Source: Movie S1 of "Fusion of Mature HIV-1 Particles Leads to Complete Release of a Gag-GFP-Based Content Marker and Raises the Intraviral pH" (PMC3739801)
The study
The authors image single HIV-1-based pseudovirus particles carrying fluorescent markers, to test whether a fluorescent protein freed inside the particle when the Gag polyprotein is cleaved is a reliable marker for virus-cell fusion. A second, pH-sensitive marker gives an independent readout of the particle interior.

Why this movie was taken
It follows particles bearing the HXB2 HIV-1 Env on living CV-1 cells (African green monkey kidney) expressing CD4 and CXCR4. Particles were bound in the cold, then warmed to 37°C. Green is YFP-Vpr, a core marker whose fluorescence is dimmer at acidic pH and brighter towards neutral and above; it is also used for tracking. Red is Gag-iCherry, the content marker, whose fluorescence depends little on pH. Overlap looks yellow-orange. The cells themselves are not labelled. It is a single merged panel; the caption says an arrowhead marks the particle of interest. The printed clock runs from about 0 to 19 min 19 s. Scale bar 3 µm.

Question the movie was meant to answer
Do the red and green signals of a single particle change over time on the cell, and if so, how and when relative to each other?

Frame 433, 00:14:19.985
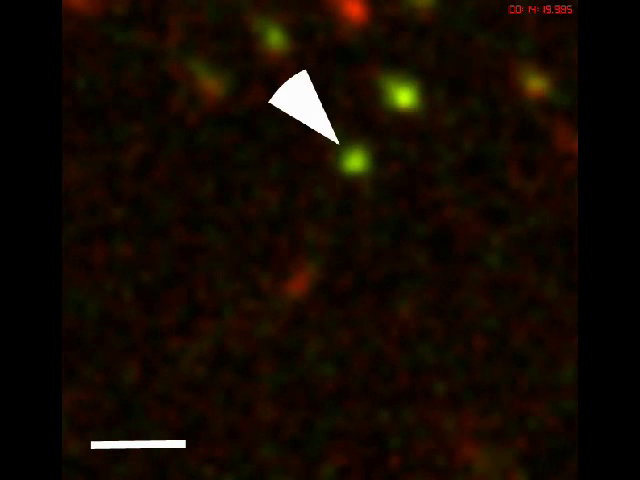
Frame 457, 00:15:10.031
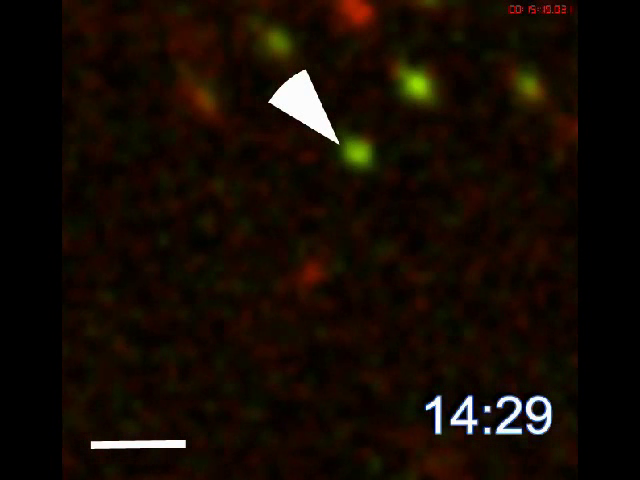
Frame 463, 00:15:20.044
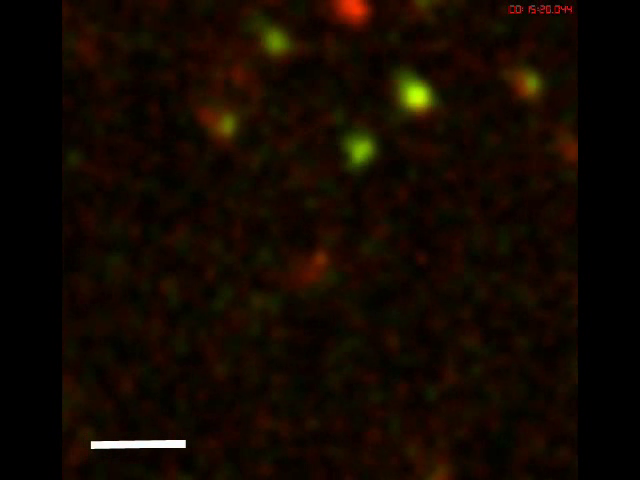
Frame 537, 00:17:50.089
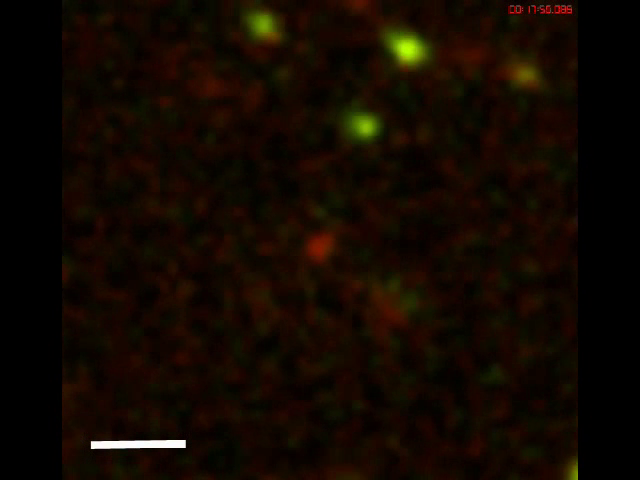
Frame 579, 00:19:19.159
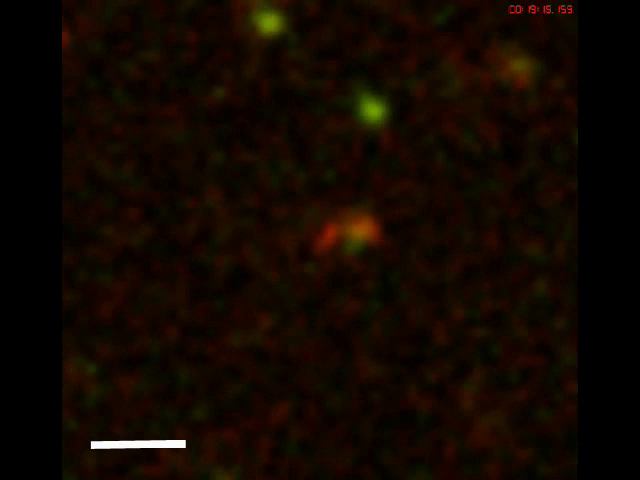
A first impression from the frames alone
ICherry disappears and YFP-Vpr brightens about 2.5-fold in the same 5 s step, 14 minutes after warming. Seen: both markers are present at 14:05. At 14:10 iCherry is at background, while YFP-Vpr stays compact in nearly the same place and is much brighter. No iCherry returns in the next five minutes, and no iCherry object leaves the site. The iCherry-only particle a few micrometres away keeps its signal, so the red channel did not fail. Known: free iCherry should leave through a wide pore, while core-bound YFP-Vpr stays and brightens as pH rises. Inference: this is a fusion event with the two readouts agreeing, in a mature particle whose iCherry was nearly all free. The size of the rise could also include relief of energy transfer from YFP to densely packed iCherry, which would couple the two signals without any pH change. Rupture in neutral medium remains possible.

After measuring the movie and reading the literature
One HIV-like particle fuses, losing its red content
Fourteen minutes after warming, one HIV-like particle on a cell loses its red internal marker while its green core marker brightens in the same 5-second step; this is the fusion event the movie was published to show, and the paper plots it.

The cause of this event is not tested in this movie: it has no inhibitor, no Env-lacking particle and no pH-insensitive core marker. What is seen is one event in one particle, the only paired step in 10 dual-colour tracks.

The observation is real. The arrowed HIV-1 pseudovirus carries both markers for 14 minutes. Between frames 424-425 (14:05) and 426-428 (14:10) iCherry falls to background, and YFP-Vpr brightens and stays compact. Since the movie's green is drawn as yellow-green, I separated the colours. iCherry goes from 83±14 to about 4, then 0.3±3. YFP-Vpr goes from 55±11 to about 152, then near 125. These steps exceed the next largest by 2.2 times (YFP) and 1.7 times (iCherry). Two neighbours do not change and the spot does not widen.

The size needs care. The 2.5-fold rise holds for displayed pixels, but the authors' plot of the same particle shows about 1.5-fold, then 1.3-fold by my reading, and the caption says 'slight'. Display contrast probably inflates it (inference, not testable here).

Fusion is the best explanation. A pore lets free iCherry out within one acquisition, and the interior takes up cytosolic pH, brightening YFP (pKa 7.1). Rupture into medium would look much the same. However, an inhibitor left 0 of 1,617 particles releasing, where about 16 would be expected at 1% (my calculation), and a later study blocked the same signal with AMD3100. The slow YFP fall afterwards weakly favours cytoplasmic entry.

Energy transfer is unlikely as the main cause. In S4, YFP doubles for three acquisitions while red is nearly unchanged, and in S5 it rises without iCherry loss. Those are acidified ASLV-A particles, so a small contribution in the HIV particle is not excluded. One measurement cuts the other way: YFP was not falling before the step, so there was no visible acidification to relieve; the authors instead assume a neutral interior slightly below the outside pH. Surface and endosomal fusion cannot be told apart.

The finding is not new. Fig. 4A shows this particle before and after, and Fig. 4B plots both traces with an arrow at the step. The text gives the interpretation and inhibitor control. The nearest later paper, PMC4749635, repeats it in the same system. Nothing is left as new except the gap between displayed and plotted YFP rise, a matter of measurement.

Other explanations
1. Rupture into neutral or alkaline medium, about 6%. For: saponin lysis gives the same paired change (Fig. 3A); spontaneous release exists, mostly in ICAM-sensor particles; HBSS may reach about pH 8 in ambient air, so rupture would also brighten YFP. Against: C52L 0 of 1,617, AMD3100, post-step YFP fall. Not testable for this one particle.
2. Relief of YFP-to-iCherry energy transfer as the main cause of brightening (release still real), about 4%. For: both changes coincide here; the paper's FRET control is for lysis, data not shown; no acidification is seen beforehand. Against: in S4 YFP doubles (67 to 127-140) for three acquisitions while red stays 104-115; in S5 YFP rises from about 38 to 200 with red near 190-210; Fig. 7, 8 and S5. These are all ASLV-A particles acidified first. A small contribution to the size is not excluded.
3. Imaging artefact or particle swap, under 1%: neighbours, width and continuous track are against it.
4. Display scaling inflates the 2.5-fold (about 80% likely; not testable without raw data). It does not remove the event.

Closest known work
PMC3739801 (source, opened): the identical event; nothing differs except the smaller plotted YFP rise.
PMC4749635 (opened in parts): nearest separate paper. Same labels, HXB2 Env and CV1/CD4/CXCR4 cells; instantaneous mCherry loss with transient YFP increase, 1.8% of particles, blocked by AMD3100. Nothing is left as new here.
PMC4625717 (opened in parts): paired change for ASLV, abrupt mCherry loss for HXB2, then YFP-Vpr loss over minutes.
PMC10510587 (opened in parts): HIV-1 iCherry release in pH-neutral vesicles, with a different pH sensor.
PMC3349758, PMC3024281 (search results only).

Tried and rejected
Residual iCherry in the first two acquisitions: 4-6 units against later SD of 3, not significant. Red object leaving: none. Other paired steps in the field: none. Particle-specific jump: 6 px, smaller than the neighbours' 9-10 px. Focus or bleaching: against. My first S4 trace used a wide window that touched a neighbour; repeated with a tight window. The S2 acquisition count in a check used a poor threshold and is not used. The first keyword search of PMC4625717 found nothing; the second did.

